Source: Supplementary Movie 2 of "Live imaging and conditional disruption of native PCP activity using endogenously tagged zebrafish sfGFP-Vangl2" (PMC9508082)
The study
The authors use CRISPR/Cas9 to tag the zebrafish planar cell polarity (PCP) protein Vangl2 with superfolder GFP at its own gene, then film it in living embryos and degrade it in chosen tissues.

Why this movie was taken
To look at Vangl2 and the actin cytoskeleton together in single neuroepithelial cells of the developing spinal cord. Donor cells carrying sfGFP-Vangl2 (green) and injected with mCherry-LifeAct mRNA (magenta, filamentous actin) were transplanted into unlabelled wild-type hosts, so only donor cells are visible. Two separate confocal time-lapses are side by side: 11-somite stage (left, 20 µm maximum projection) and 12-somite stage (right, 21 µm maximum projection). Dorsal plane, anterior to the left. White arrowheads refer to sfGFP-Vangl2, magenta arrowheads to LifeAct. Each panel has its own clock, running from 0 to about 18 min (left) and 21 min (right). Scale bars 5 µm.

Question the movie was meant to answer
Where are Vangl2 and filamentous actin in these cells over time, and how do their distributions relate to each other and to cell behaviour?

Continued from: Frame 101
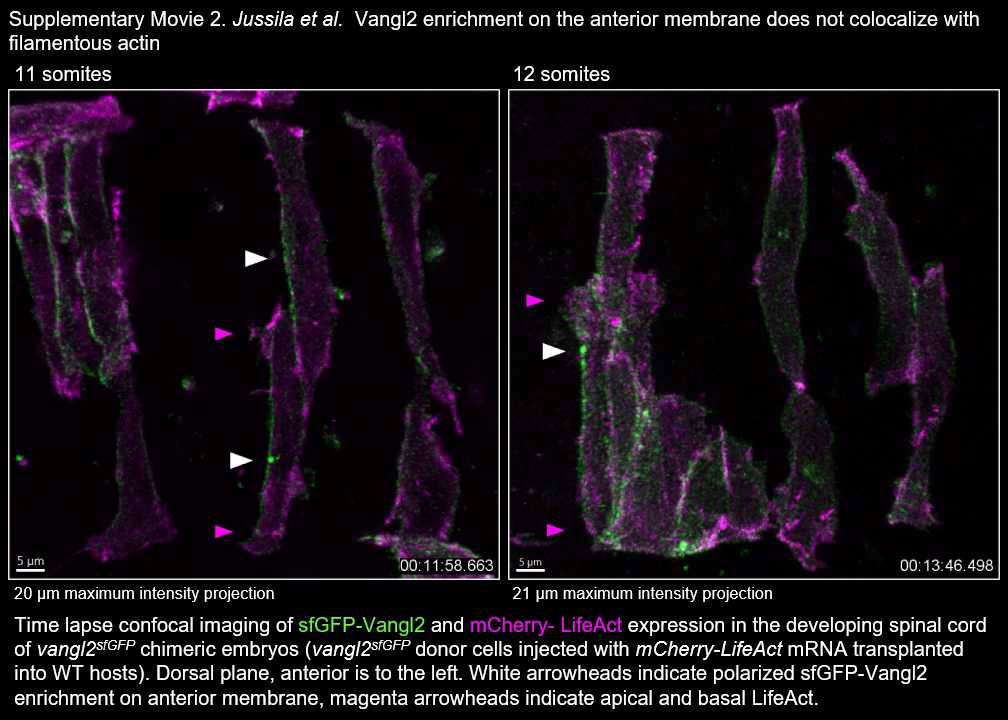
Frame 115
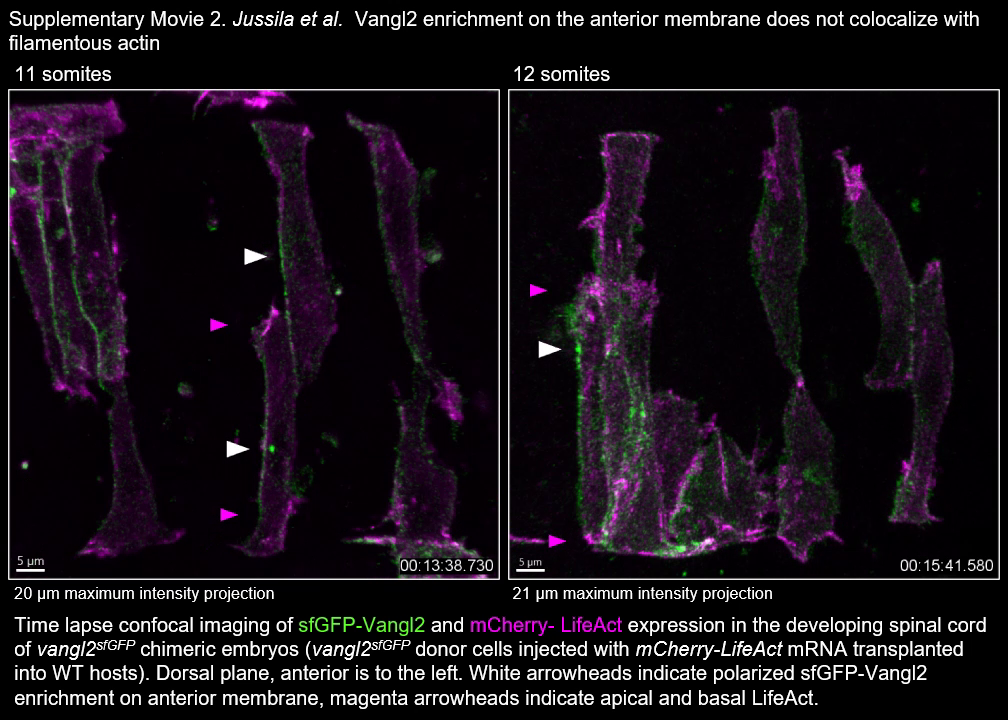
The apical end of the 12-somite cluster separates Vangl2-rich from actin-rich membrane more clearly. Its broad LifeAct ruffle narrows into patches, while a hazy Vangl2-rich fringe with little LifeAct appears just anterior to them, above the persistent beaded line. This could be a thin membrane fold or protrusion carrying Vangl2. Basally, LifeAct first brightens as a diffuse patch, then resolves into strands and a stronger basal edge, where some Vangl2 overlaps it.

In the marked 11-somite cell, the apical spikes collapse into a narrow, LifeAct-bright tip. The Vangl2 punctum shifts apically and inward, first to the inner face of the anterior edge and then about 1.4 µm inside it, while a thin Vangl2 line runs unbroken past it along the membrane. Endocytosis is the simplest reading, although a fold or tilted membrane in projection is not excluded. It gains no obvious LifeAct focus.

New actin-rich protrusions form along flanks, including one near a probable daughter's lateral tip and another on the cell across the midline from the cluster. The daughters' joining LifeAct spot shrinks but persists. Posterior to them, a dense lateral tuft returns.

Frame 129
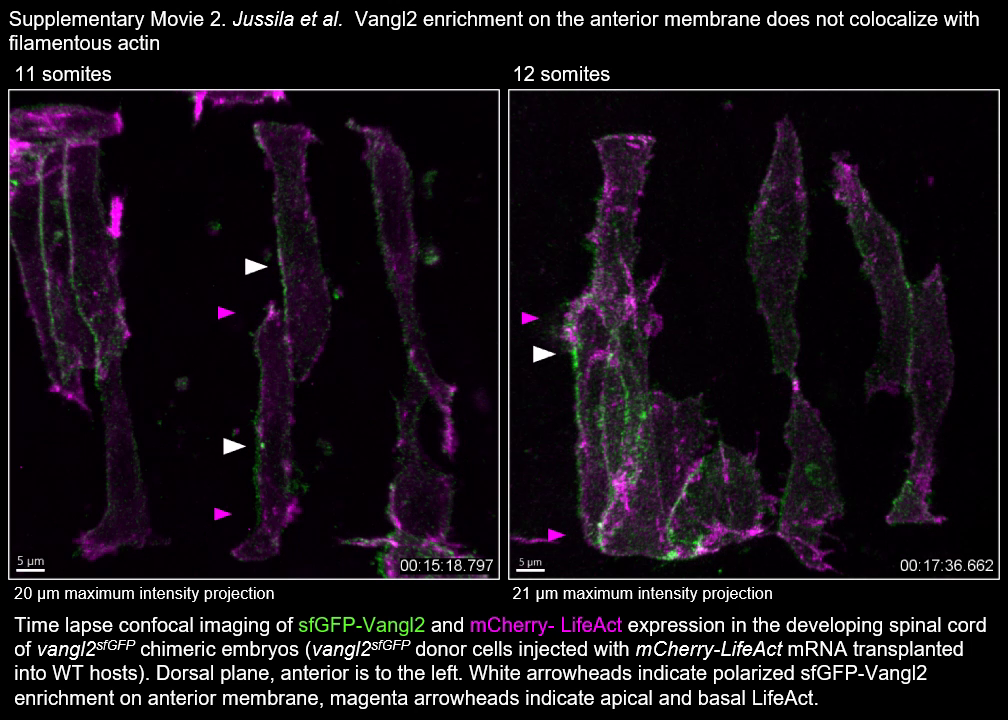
The apical actin of the 12-somite cluster moves into territory that was Vangl2-rich, so the sharp separation there was temporary. LifeAct ruffles now occupy much of the hazy anterior fringe and partly overlap Vangl2, while the beaded line just basal to it becomes a short continuous streak with little LifeAct. Actin probably assembles in the same fold, though projection could stack two membranes.

In the marked 11-somite cell, the Vangl2 punctum first stays about 1.2 µm inside the anterior edge, then dims and lies against the inner side of that edge, about 0.6 µm from the Vangl2 line, where it overlaps LifeAct. The edge itself looks doubled and ruffled there, so the membrane may have folded over the punctum. Approach toward the surface is also possible. Its apical tip shrinks as LifeAct gathers in spikes on the posterior flank near the foot.

A LifeAct-dense body grows beside the anterior cluster's posterior flank with almost no Vangl2, probably a protrusion, though its parent cell is unclear.

One probable daughter loses its flank protrusion and tapers laterally; the other spreads actin strands basally. Both taper toward their joining LifeAct spot, which brightens and stretches along a neck several micrometres long, so the daughters begin to draw apart while still linked.

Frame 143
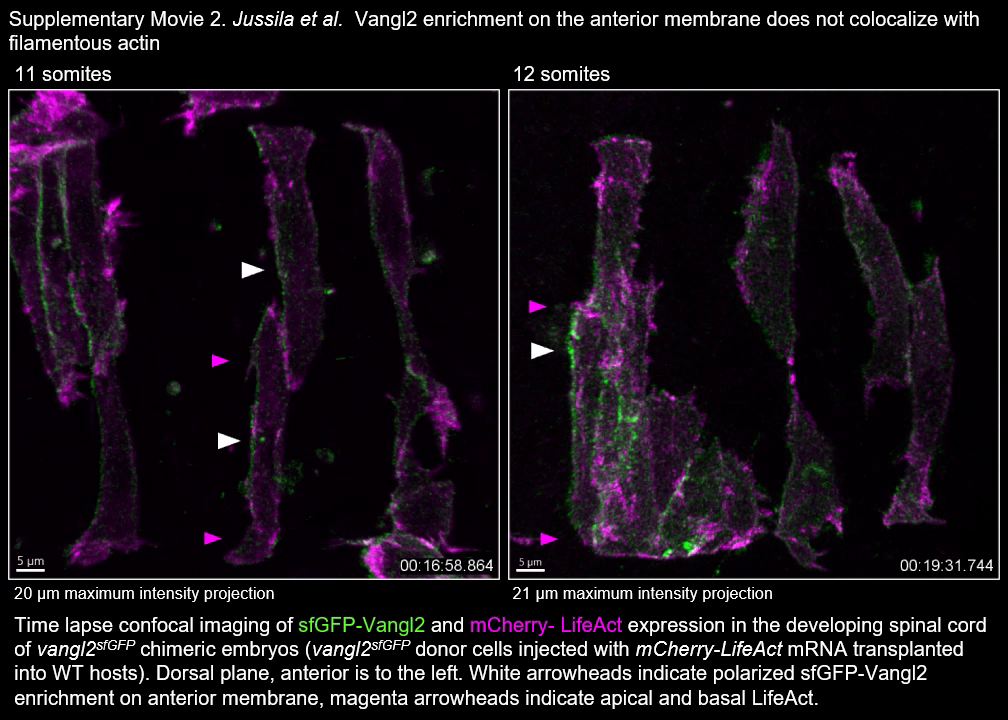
The link between the probable 12-somite daughters stretches into a thread. Their joining LifeAct spot splits into two aligned foci as the cell bodies draw apart, and the narrow neck lengthens from about 5 µm to 7-9 µm. LifeAct falls almost to background between the two foci, as it might at a midbody or at a break, so abscission is neither shown nor excluded.

Actin withdraws from the contested apical fold of the 12-somite cluster as Vangl2 takes over its outline. The broad LifeAct ruffle shrinks to a small apical patch, and the short Vangl2 streak extends apically into a longer beaded line along the anterior edge. The overlap was therefore brief, although weak LifeAct still follows the line. In the dome-shaped cell the anterior Vangl2 line becomes patchier, while the bright Vangl2 foci at its basal edge persist, with donor overlap obscuring which membrane carries them.

In the marked 11-somite cell, actin builds a protrusion on the anterior flank just basal to the apical tip, which then sharpens into a thin spike. The Vangl2 punctum lies farther basally and again about 1.5 µm inside the anterior line, favouring an internal compartment over a passing fold. The dense body beside the anterior cluster opens into a spiky ruffle, supporting its reading as a protrusion.

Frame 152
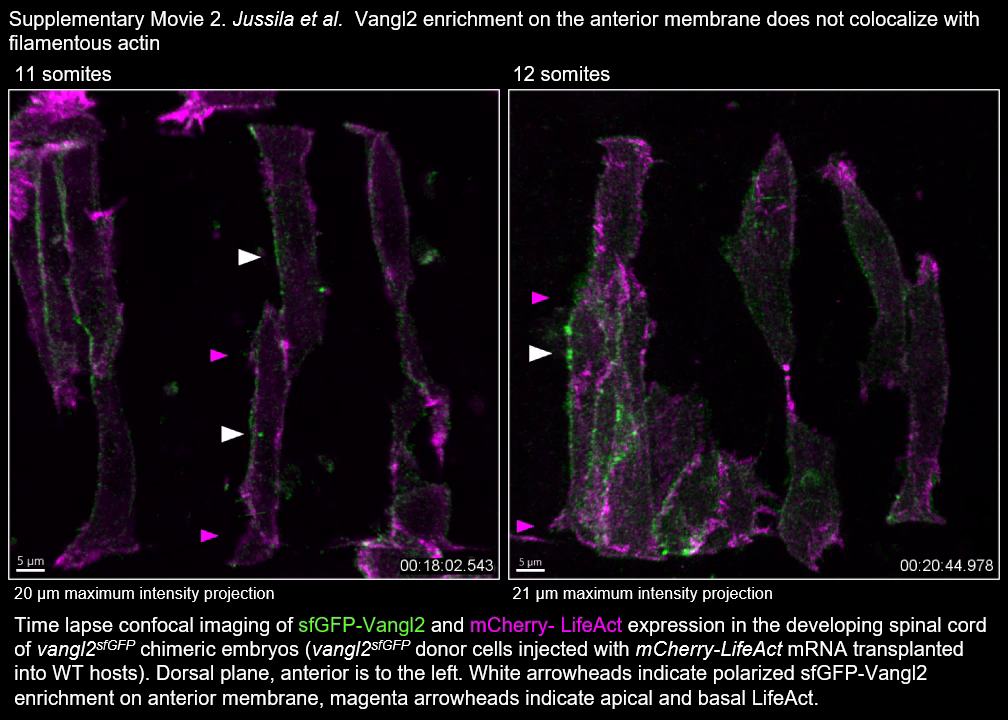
The probable 12-somite daughters pull their apical ends into points, and the thread between them reaches 8-10 µm and fills with LifeAct for most of its length. It ends in a bead at the daughter across the midline, separated from the rest by a short stretch poor in LifeAct. A stretched late cytokinetic bridge with a midbody would look like this, but so would an adhesive tether, and abscission at the gap is not excluded. The daughter across the midline no longer shows a measurable anterior Vangl2 bias, whereas its sister keeps a weak one.

In the neighbouring cluster, the apical LifeAct patch beside the anterior edge disperses and a straight actin strand forms toward the posterior side. The beaded anterior Vangl2 line condenses to a few puncta, brightest apically, where LifeAct remains weak. The dome-shaped cell sends thin protrusions toward the adjacent daughter, probably exploring that space.

In the marked 11-somite cell, the anterior protrusion collapses. LifeAct concentrates at its border with the cell across the midline and, separately, on its posterior flank nearer the foot. The Vangl2 punctum remains about 1.4 µm inside a continuous anterior Vangl2 line. In the marked cells, anterior Vangl2 has therefore outlasted repeated actin turnover, with only brief or ambiguous overlap. This argues against a shared, stable actin-rich domain, but does not test whether weak cortical actin helps maintain Vangl2.

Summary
Neuroepithelial cells span from basal feet to apical ends at the midline, and PCP gives them an anterior-posterior axis as well. At the start of both panels, Vangl2 is already enriched in patches along anterior membranes, while LifeAct is strongest in basal feet and apical protrusions. Actin structures then repeatedly spread, collapse and reform between images taken about 50 s apart, probably as cells explore their surroundings. In the marked cells Vangl2 changes in texture but keeps its side. In the marked 11-somite cell, an anterior patch condenses into a bright punctum by 07:44. From about 12:44 that punctum leaves the edge, and it lies roughly 1.5 µm inside a continuous anterior Vangl2 line at 18:02. In the 12-somite cluster, anterior puncta persist from 00:00 to 20:44, with brief apical overlap with LifeAct at about 16:23 to 18:08.

Meanwhile, two probable daughters, rounded and joined at 00:00, re-elongate by 04:52, touch over a broader contact, then taper toward a LifeAct spot. From about 17:15 they draw apart on a LifeAct-rich thread that reaches 8-10 µm by 20:44. Both show anterior Vangl2 bias at 00:00, about twofold by 03:39. It then fades to undetectable in the daughter across the midline by about 17:15 and stays weakly present in its sister. General dimming of Vangl2 in neighbouring cells is only about 30%.

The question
Vangl2 concentrates anteriorly, whereas filamentous actin concentrates at the apical and basal ends and in transient flank protrusions. The movie answers the localisation question clearly for Vangl2-rich patches in the marked cells: bright Vangl2 and bright LifeAct are mostly separate in both panels at 00:00, at 08:38 (left) and at 20:44 (right). Overlap is brief or falls where donor cells touch, as along the basal edge of the 12-somite cluster and where the daughters meet, and projection may stack membranes there. Weak cortical actin also lies along anterior membranes, so the separation is one of enrichment. LifeAct on the marked 11-somite cell's posterior side lies largely where another donor's apical end rests, so it cannot be read as a posterior actin domain. The link to behaviour is answered only partly: actin changes with protrusion and re-elongation, and Vangl2 bias persists through them in the marked cells but not in one daughter. Without perturbation, neither cause nor independence is shown.

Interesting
First, the probable daughters seem linked for most of 20 minutes while re-elongating on opposite sides (right panel). The link is not constant: narrow spot, broader contact, then a stretched thread whose LifeAct is interrupted beside one bead from about 19:00. This could be a late bridge with a midbody or an adhesive tether. I am fairly confident of the link until then, less that it is cytokinetic. A midbody marker, a membrane label and photoconversion of cytoplasm in one daughter would test this.

Second, both daughters are anteriorly biased at 00:00. Companion movies of the same study show anterior enrichment lost in mitosis and new daughters evenly outlined, so bias was probably regained before they elongated, perhaps with help from host neighbours, and then faded in one. Confidence is moderate, because the division was not filmed and membrane angle affects brightness. Following daughters from mitosis beside wild-type and Vangl2-deficient hosts would test this.

Third, the marked 11-somite cell's Vangl2 punctum moves from the anterior edge to the interior (12:44 to 18:02, left), briefly nearing the edge at 15:18. In fly wing, Prickle promotes endocytosis of Vang from clusters (PMC4440771), so condensation may precede internalisation here too. Confidence is moderate, with one punctum and a projection. Single planes with an endosome marker would test it.

